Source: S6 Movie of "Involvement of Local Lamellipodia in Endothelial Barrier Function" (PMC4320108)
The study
The authors film living human umbilical vein endothelial cells (HUVEC) grown as confluent monolayers, and compare the behaviour of their edges, actin and cell-cell junctions with measurements of how well the monolayer works as a barrier, with and without drugs.

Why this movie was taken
It is the baseline recording, with no drug added, for the junction part of the study. Cells were transfected with VE-cadherin-GFP, a fluorescent version of an endothelial cell-cell junction protein. Single greyscale panel; brighter means more VE-cadherin-GFP. Not all cells express detectable levels, so dark areas can also be occupied by cells. Fluorescence time-lapse on an inverted microscope at 37°C, with physiological salt solution flowing slowly over the cells. 200 frames; the printed clock runs from 0 to 52.536 min, about 16 s per frame if evenly spaced. Scale bar 10 µm. Display brightness and contrast were adjusted; focus was sometimes readjusted during recordings in this study.

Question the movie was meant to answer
In unstimulated cells, where is VE-cadherin-GFP, and how do it and the cell edges behave over time?

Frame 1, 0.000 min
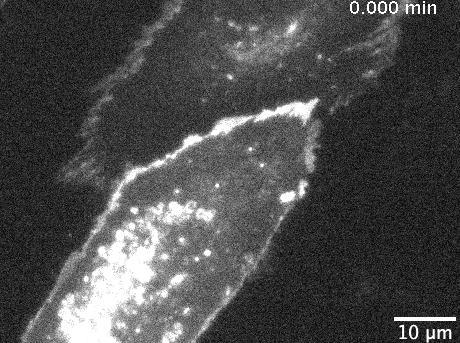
Endothelial cells line vessels and hold the barrier together partly through VE-cadherin, which binds VE-cadherin on the neighbouring cell and connects through catenins to actin. In other work, this adhesion is continually remodelled as cadherin is delivered, clustered and internalised, and as actin pushes or pulls on the cell edges. This recording asks how much of that remodelling an unstimulated monolayer does, as a reference for the drug experiments.

At the start, two neighbouring cells express detectable VE-cadherin-GFP, one strongly and one weakly, and the dark surroundings are probably occupied by unlabelled cells. Their shared border carries the strongest, nearly continuous junctional signal, probably because both cells supply tagged cadherin there; stronger clustering could add to it. Borders facing dark neighbours are fainter and varied: the strong expresser has a thin, linear edge along one flank and a broader patch near its tip, while the weak expresser has wide, streaky borders, suggesting cadherin spread over overlapping cell margins.

The strong expresser also holds a dense mass of vesicle-like structures, with separate puncta around it. These could be secretory, endosomal or lysosomal, and overexpression may enlarge this pool. The junctions look established, but one frame cannot show whether they are static or turning over.

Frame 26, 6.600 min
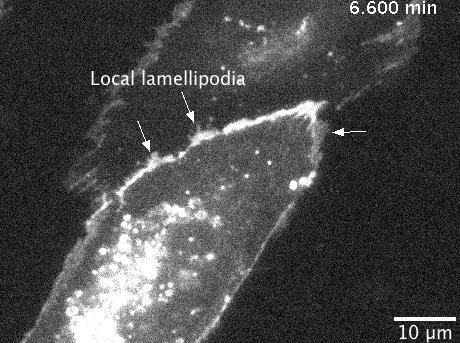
The strong expresser is pushing small, short-lived lamellipodia past an intact junction. Thin VE-cadherin-GFP-bearing sheets, marked by the authors, reach up to about 2 µm into the weak neighbour's territory: one starts near the bend of the shared border within about a minute and shifts toward the cell's tip, and a second spreads farther along by 3–4 minutes. By 6.6 minutes both are small, ragged remnants. Local Arp2/3-driven actin branching probably extends them, as in other HUVEC work where such sheets overlap the neighbour and carry VE-cadherin (PMC5738342), although tagged cadherin from the neighbour could contribute.

The larger change is at the bend. The bright line that rounded it straightens, and by about 6 minutes the shared border ends in an inward hook, set off by a narrow dim strip from a flank that has become broader and fainter. The strip still carries about as much signal as the cell interior, so spread or overlapping membrane is likelier than an open gap.

Where the tip-side flank bends, an elongated cadherin-rich cluster divides: a compact spot narrows off its inner end from about 4 minutes and lies separate by 6.6. Internalisation would fit, but so would a vesicle that had rested against the edge. Brief defocus near 5–6 minutes prevents reading intensity changes as cadherin loss.

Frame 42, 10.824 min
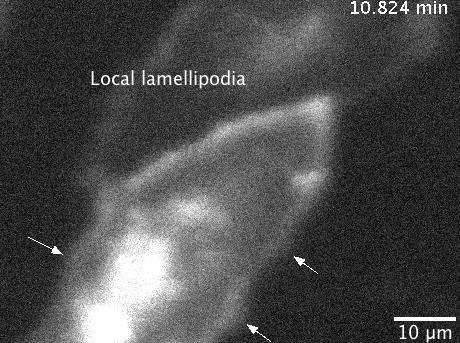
The strong expresser's sheet on the shared border is being absorbed while its flanks become active. From 7 to 9 minutes the sheet creeps toward the cell's tip, shrinks to a knob by 9.5 minutes and is nearly flush with the junction by 10. The border stays essentially continuous, so this protrusion cycle ends without a visible gap. Loss of actin-driven push, or retraction, probably pulls the sheet back, though some of its cadherin could join the junction.

At the bend, a faint VE-cadherin-GFP line reconnects the end of the shared border to the flank by about 8.5 minutes, outside the inward hook, which persists. The cell therefore seems to rebuild its corner a little farther out and keep the older strand inside. The flank beside it stays broad and faint. The compact spot that parted from the tip-side edge remains separate.

Along the tip-side flank, faint cadherin spreads outward beside the thin linear edge, clearest near the tip by 10 minutes, and the authors mark both flanks. A sheet sliding over or under an untagged neighbour would fit. At the tip corner, short parallel streaks appear, perhaps cadherin aligned with actin bundles or retraction folds. By 10.8 minutes defocus hides the outcome.

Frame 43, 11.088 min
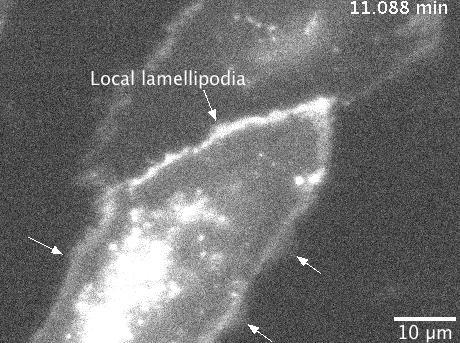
The shared junction has come through the blurred interval intact: VE-cadherin-GFP runs along it as a nearly continuous, finely stepped line. The smooth outline at 10.8 minutes was therefore a focus effect. The junction and vesicles look sharper because focus is returning, but the brightening is not cadherin recruitment: the whole field, including ground with no detectable cadherin, is brighter in this frame.

Midway along the border, a slight thickening bulges toward the weak neighbour where the authors mark a local lamellipodium. It could be a new sheet starting or a remnant of the earlier one; its growth would decide.

Both flanks of the strong expresser appear to have broad, faint margins. On the ragged side this fits the spreading membrane already seen there; on the tip side a dim fringe lies outside the thin edge, perhaps a sheet over or under an untagged neighbour, but focus is still too soft to give its width. The two compact spots where that flank bends, already separate before the blur, are still there.

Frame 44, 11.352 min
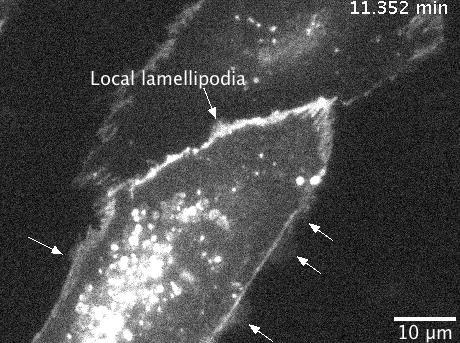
The strong expresser still has a small lamellipodium on the shared border: at the midway bulge, a faint VE-cadherin-GFP fringe now fans about 1–2 µm into the weak neighbour's territory, while the bright junction behind it stays nearly continuous. This favours a thin sheet over a simple junctional thickening. Because focus sharpened over these 16 seconds, its growth is uncertain.

The two flanks differ clearly once sharp. The tip-side flank is mainly a thin, linear junction, with only a very faint haze outside it where the authors mark three sites, probably thin sheets overlapping untagged neighbours. The opposite flank really is wide and ragged, and the tip patch is finely streaked, which fits overlapping membrane, perhaps organised by actin bundles. At the bend, the inner hook survives beside a strand that now runs out to the ragged flank.

The dense internal mass resolves into many separate vesicles, so part of its apparent bulk was blur and the brief field-wide brightening. Of the two compact spots, the inner one sits inside the edge and is probably a vesicle or an internalised cluster; the other remains ambiguous.

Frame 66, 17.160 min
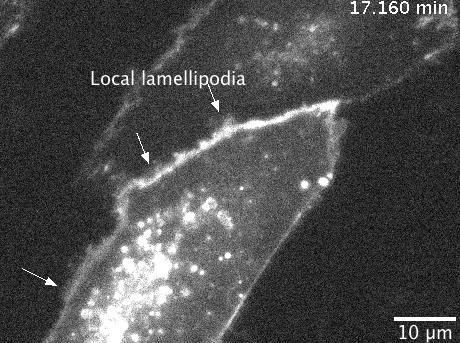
The strong expresser keeps starting and ending small protrusions at separate sites while the shared junction holds. The midway lamellipodium shrinks to a knob by about 14 minutes, is hard to see at 15.3 minutes, when focus is soft, and fans into a faint fringe again by 17.2 minutes, probably renewed actin branching at the same spot. A second sheet appears between it and the bend at about 13 minutes and lasts several minutes; by 17.2 minutes the marked activity lies about 2–3 µm nearer the bend. VE-cadherin-GFP stays nearly continuous behind both, consistent with sheets overlapping the neighbour while older adhesion persists.

On the ragged flank, a thin shelf spreads around 13–15 minutes, then recedes as activity moves several micrometres away from the tip. The tip-side sheets fade, leaving a thin linear junction with no marked sites.

The weak expresser's streaky outer border becomes narrower and more linear, and lies farther inward. Contraction or less overlap could explain this, though slight drift and focus contribute.

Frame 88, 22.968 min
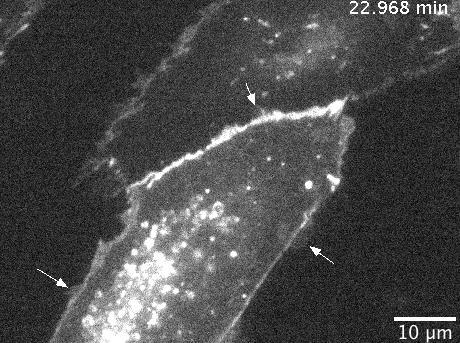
The strong expresser shifts its protrusive activity along the shared border toward the tip while the junction holds. Up to four sites are active near 18 minutes. The sheet by the bend is gone by 20, leaving short, overlapping VE-cadherin-GFP strands, and the midway sheet shrinks to a small spike by 21–22. A faint fringe farther toward the tip comes and goes from 18 minutes and is the only site on this border still marked at 23. Locally restarted Arp2/3-driven branching could produce this pattern.

The tip patch narrows to a thin band with a small knob, and the streaks running inward from the junction's end persist to about 21 minutes and then shorten, perhaps as tension on attached actin falls. The outer compact spot changes from round to angular at the membrane, favouring an edge cluster or fold over a vesicle. The tip-side flank regains a faint haze by 22–23 minutes.

The weak expresser's outer border is serrated, with small tufts, but remains narrower and straighter than the wide streaks it began with. That edge is reorganising gradually, with its cadherin drawn toward a line rather than spread across a broad margin.

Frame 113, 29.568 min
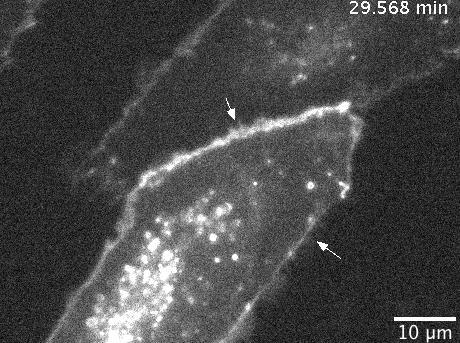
The strong expresser cycles through three protrusion sites on the shared border, each lasting only minutes. Toward the tip, the fringe grows into a thin-rimmed loop by 25 minutes, then shrinks. Near the bend, a faint sheet appears from 24 minutes, fans out by 26.4 and lies nearer mid-border by 27.5. The midway knob reopens as a small fan at 27.5 and then joins the tip-ward fringe as one frayed stretch. Branched actin restarting at neighbouring sites probably explains this.

Near the bend, the short VE-cadherin-GFP strands close into a small loop or patch, with no visible gap, probably cadherin rearranging within overlapping membrane. The notch that has lain below the bend since about 12 minutes, with short spikes along it, becomes shallower and smoother after 28 minutes, and the bend looks rounder. Local retraction could do this, but focus softens at the same time and may hide the thinnest part of the edge.

The tip-side junction becomes patchier, with transient hazes outside it, and the compact edge spot reshapes into a hooked form, further favouring a membrane cluster or fold. The weak expresser's outer border straightens further while faint hazes appear outside it, so it probably extends small sheets too.

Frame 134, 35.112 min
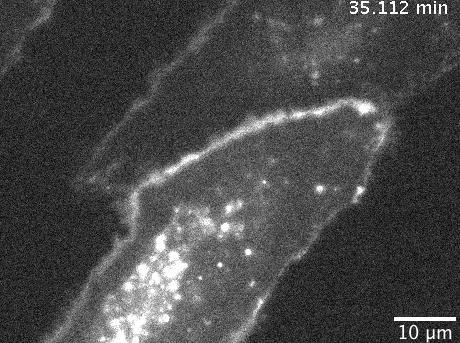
The strong expresser is spreading at its tip while the shared junction stays continuous. The tip pushes outward 3–4 µm relative to an internal vesicle, fastest near 30–32 minutes; the junction's end and the compact edge spot follow by about 1–1.5 µm, further support that the spot is attached at the edge. The shared border lengthens with it, from about 36 to 40 µm between bend and tip corner. Actin-driven spreading, perhaps with the untagged neighbour yielding, probably moves this corner. The junction's end frays, then gathers into a bright clump beside a dim stretch, which need not be a physical gap.

Once focus returns at 31.7 minutes, the bend stands out again and the notch below it is still present, about as deep into the cell as before, so the rounding was not a lasting retraction. From 32.5 minutes short parallel VE-cadherin-GFP streaks fan outward from the notch, perhaps tethered or overlapping membrane; softer focus merges them into a haze by 35.1.

Near the bend, paired strands remain visible at 33–34 minutes, while a knob-like protrusion farther along flattens. Fine spikes along the midway-to-tip stretch continue until at least 34 minutes. The weak expresser's outer border becomes a thin, nearly straight line.

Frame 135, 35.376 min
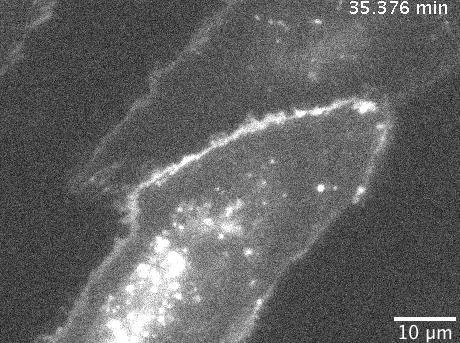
The strong expresser's shared junction is still finely active, and little has truly changed in these 16 seconds. Refocusing restores a serrated VE-cadherin-GFP line, with small spikes and a ragged fringe along the midway-to-tip stretch, so the smooth border at 35.1 minutes was blur and the small protrusions seen until 34 minutes have not stopped. The junction behind them remains nearly continuous.

At the bend notch, the haze resolves again into short projections pointing outward, which fits persistent tethered or overlapping membrane. The clump at the junction's end and the dim stretch beside it remain, so this uneven cadherin distribution is probably real, though untagged cadherin could still bridge the dim part.

The dense vesicles look swollen and merged, but the whole field is brighter in this frame, including ground with no detectable cadherin, which pushes them toward white. This shows neither fusion nor a rise in cadherin, and no delivery to the junction is resolved.

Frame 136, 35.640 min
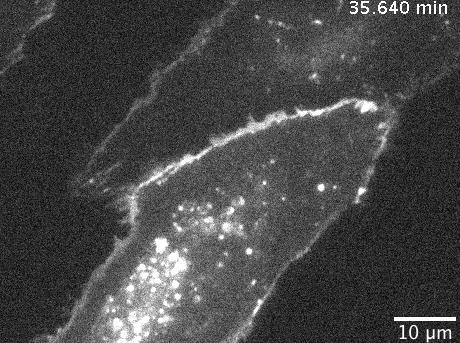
The strong expresser's shared junction has kept its form over these 16 seconds, and finer focus now shows its structure better than its motion. Near the bend, VE-cadherin-GFP resolves into a bright main strand with a thinner, broken strand just inside it, separated by narrow dim slits. Such strands probably mark separate lines of adhesion within a zone where the two cells overlap, so the dim slits need not be openings between cells. In zebrafish vessels, a second junction forms at the front of a junction-based lamellipodium and then merges with the older one (PMC6119192); a similar process could leave paired strands here, though no merging is seen in this interval.

At the bend notch, short projections still point outward from the edge, consistent with tethered or overlapping membrane. Small spikes and a faint fringe remain midway along the border, so protrusions are still present there, but no new one can be timed to this interval.

The vesicle mass separates into many individual vesicles as the field-wide brightness returns to normal and focus sharpens, so its merging was an imaging effect rather than fusion.

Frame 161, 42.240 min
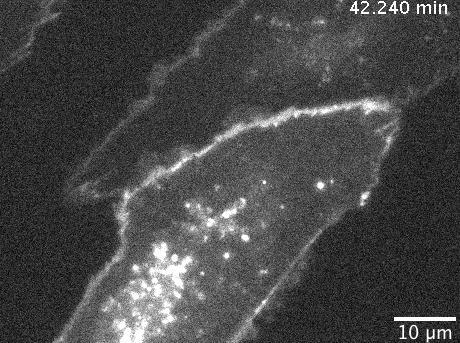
The strong expresser fills its bend notch and extends its tip while keeping the shared junction intact. From about 35 to 38 minutes the notched flank moves outward by roughly 2 µm; short projections remain along it until about 40, then give way to a smoother VE-cadherin-GFP line by 42. Renewed actin-driven spreading or falling tension could explain this.

At the tip, cadherin signal comes to span the former dim stretch by about 39 minutes, and short streaks run inward beside it. The labelled border therefore gains about 4 µm at this end, reaching some 44–45 µm, partly by tip spreading and partly because cadherin now marks membrane that was dim. Supply from existing junction, diffusing or newly delivered cadherin cannot be told apart.

Elsewhere the border becomes less serrated, while fresh faint sheets extend into the weak neighbour, near the bend by 41 minutes and also midway by 42. Near the bend, the paired strands blend into one broad line, perhaps by merging, though softer focus may contribute. The tip-side flank loses its kink and straightens, with thin sheets outside it from about 39 minutes.

Several vesicles line up into a beaded, rod-like row with a hooked end by about 40 minutes, still present at 42.2, suggesting a tubular endosome or vesicles along a shared track.

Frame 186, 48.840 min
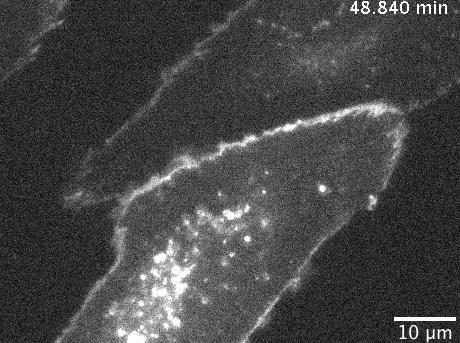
The strong expresser is shifting sideways, giving ground along its shared border while its opposite flank advances. The middle of that border draws in by roughly 1–1.5 µm relative to an internal vesicle, mostly after 45 minutes, flattening its arch. VE-cadherin-GFP stays nearly continuous, so the weak neighbour probably spreads or is pulled along with it. Actomyosin tension could straighten the junction, though a push from the neighbour would look similar.

The tip-side junction moves outward, by about 0.5–1 µm along the lower flank and about 2 µm nearer the tip, and the compact edge spot follows by about 1 µm. Faint sheets lay ahead of part of the lower flank, where overlapping membrane may prepare new adhesion, but the largest advance is where none was clear, so whole-cell spreading could explain it. The tip itself becomes rounder.

The midway sheet folds back by about 44 minutes, while ones nearer the bend spread, the larger ending as a loop with a bright rim, probably its membrane edge. The weak expresser's streaky lower corner resolves into a thin VE-cadherin-GFP line reaching the bend, so its margin there probably becomes a more ordered junction with the dark cell.

The vesicle row with its hooked end persists through nearly the whole interval.

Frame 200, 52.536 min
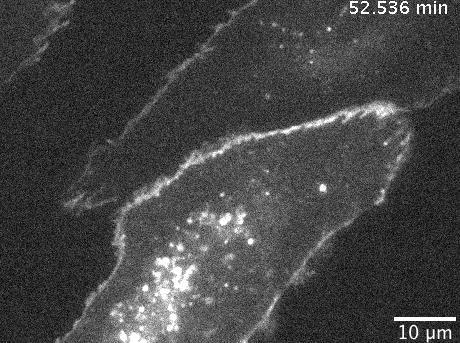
The strong expresser keeps remodelling its shared border to the end without a visible gap. After about 49–50 minutes the stretch beside the bend draws in by a little under 1 µm and becomes serrated, while the neighbouring midway stretch bulges out by about half a micrometre, so the recent straightening was not a settled state. The bright-rimmed loop collapses by about 50 minutes; a faint sheet then spreads tip-ward beside it and flattens into a frayed VE-cadherin-GFP band. Local actin-driven protrusion alternating with contraction could produce both movements.

The tip-side margin advances about 0.5–1 µm near the compact edge spot and separates into parallel streaks, probably cadherin along actin bundles or membrane folds. The edge spot moves outward by just over 1 µm and narrows into the edge line, strengthening its reading as a membrane cluster or fold. Fresh sheets fan beyond the tip-side flank.

The vesicle row breaks into clusters by 52 minutes, favouring separate vesicles over one tubule, though height differences could contribute.

Unstimulated junctions here are therefore persistent but continually reshaped, though molecular turnover and barrier function were not measured.

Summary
Endothelial cells stay attached through VE-cadherin while their edges keep moving. From 0 to 52.5 min the border between the two main tagged cells kept a nearly continuous VE-cadherin-GFP line. Small sheets, about 1–2 µm deep and lasting minutes, spread beyond it at changing sites in nearly every sharp stretch. In other HUVEC work such sheets are Arp2/3-driven and overlap the neighbour (PMC5738342); actin was not imaged here.

Larger reshaping accompanied these cycles. At 6–9 min the strong expresser's bend split into an inner hook and a broad flank, then reconnected. A notch lay below the bend from about 12 min and filled at 35–38 min. The tip spread, fastest at 30–32 min, and the shared border lengthened from about 34 µm to 36–38 µm before 30 min, 40 µm at 35.6 and 45 µm by 39–42 min, then held. The weak expresser's wide, streaky outer border condensed into a thin line by about 34 min. The bright vesicle pool shrank while diffuse signal fell by roughly a third; bleaching, focus and movement out of view could all contribute.

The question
Partly answered. VE-cadherin-GFP lies in a bright, finely serrated line between tagged cells, in thinner or streaky borders facing dark territory, in faint lamellipodial sheets, and in many internal vesicles (0.000, 29.568 and 35.640 min). Junctions persist while their edges protrude, retract and lengthen (compare 11.352, 35.640 and 52.536 min). No clear gap opened, but dark neighbours and untagged cadherin cannot be seen. In the authors' continuation of these same cells, thrombin breaks this border into short pieces, so such breaks would have been visible. Soft focus (10.824 min) and brief field-wide brightening (11.088 and 35.376 min) limit judgement of intensity. The whole scene shifts several micrometres, so stage drift and cell movement are not separated. This is essentially one strong expresser; overexpressed VE-cadherin-EGFP suppressed such sheets in other HUVEC experiments (PMC5738342), so it may understate them.

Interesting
1. The shared border lengthens by about a third without visibly breaking, mostly at the tip between 30 and 39 min, as the cell spreads and cadherin fills a dim stretch. The lengthening is fairly certain, though its end points carry a 1–2 µm error; the source is unknown. Photoconvertible VE-cadherin could distinguish old from new protein.

2. Where the tip-side flank bends, a compact spot parts from an edge cluster at about 4–7 min and then stays inside as the edge moves away. It could be internalised junctional cadherin or a vesicle left behind. Confidence is low. Surface labelling of VE-cadherin before filming would test it.

3. The notch carries short outward projections at 32–40 min and fills with a smoother edge by 42. Cadherin tethers may hold the neighbours and guide recovery; the shape change is fairly certain, the tethering a guess. Membrane labels in both cells, with laser cuts or a VE-cadherin-blocking antibody, would test it.

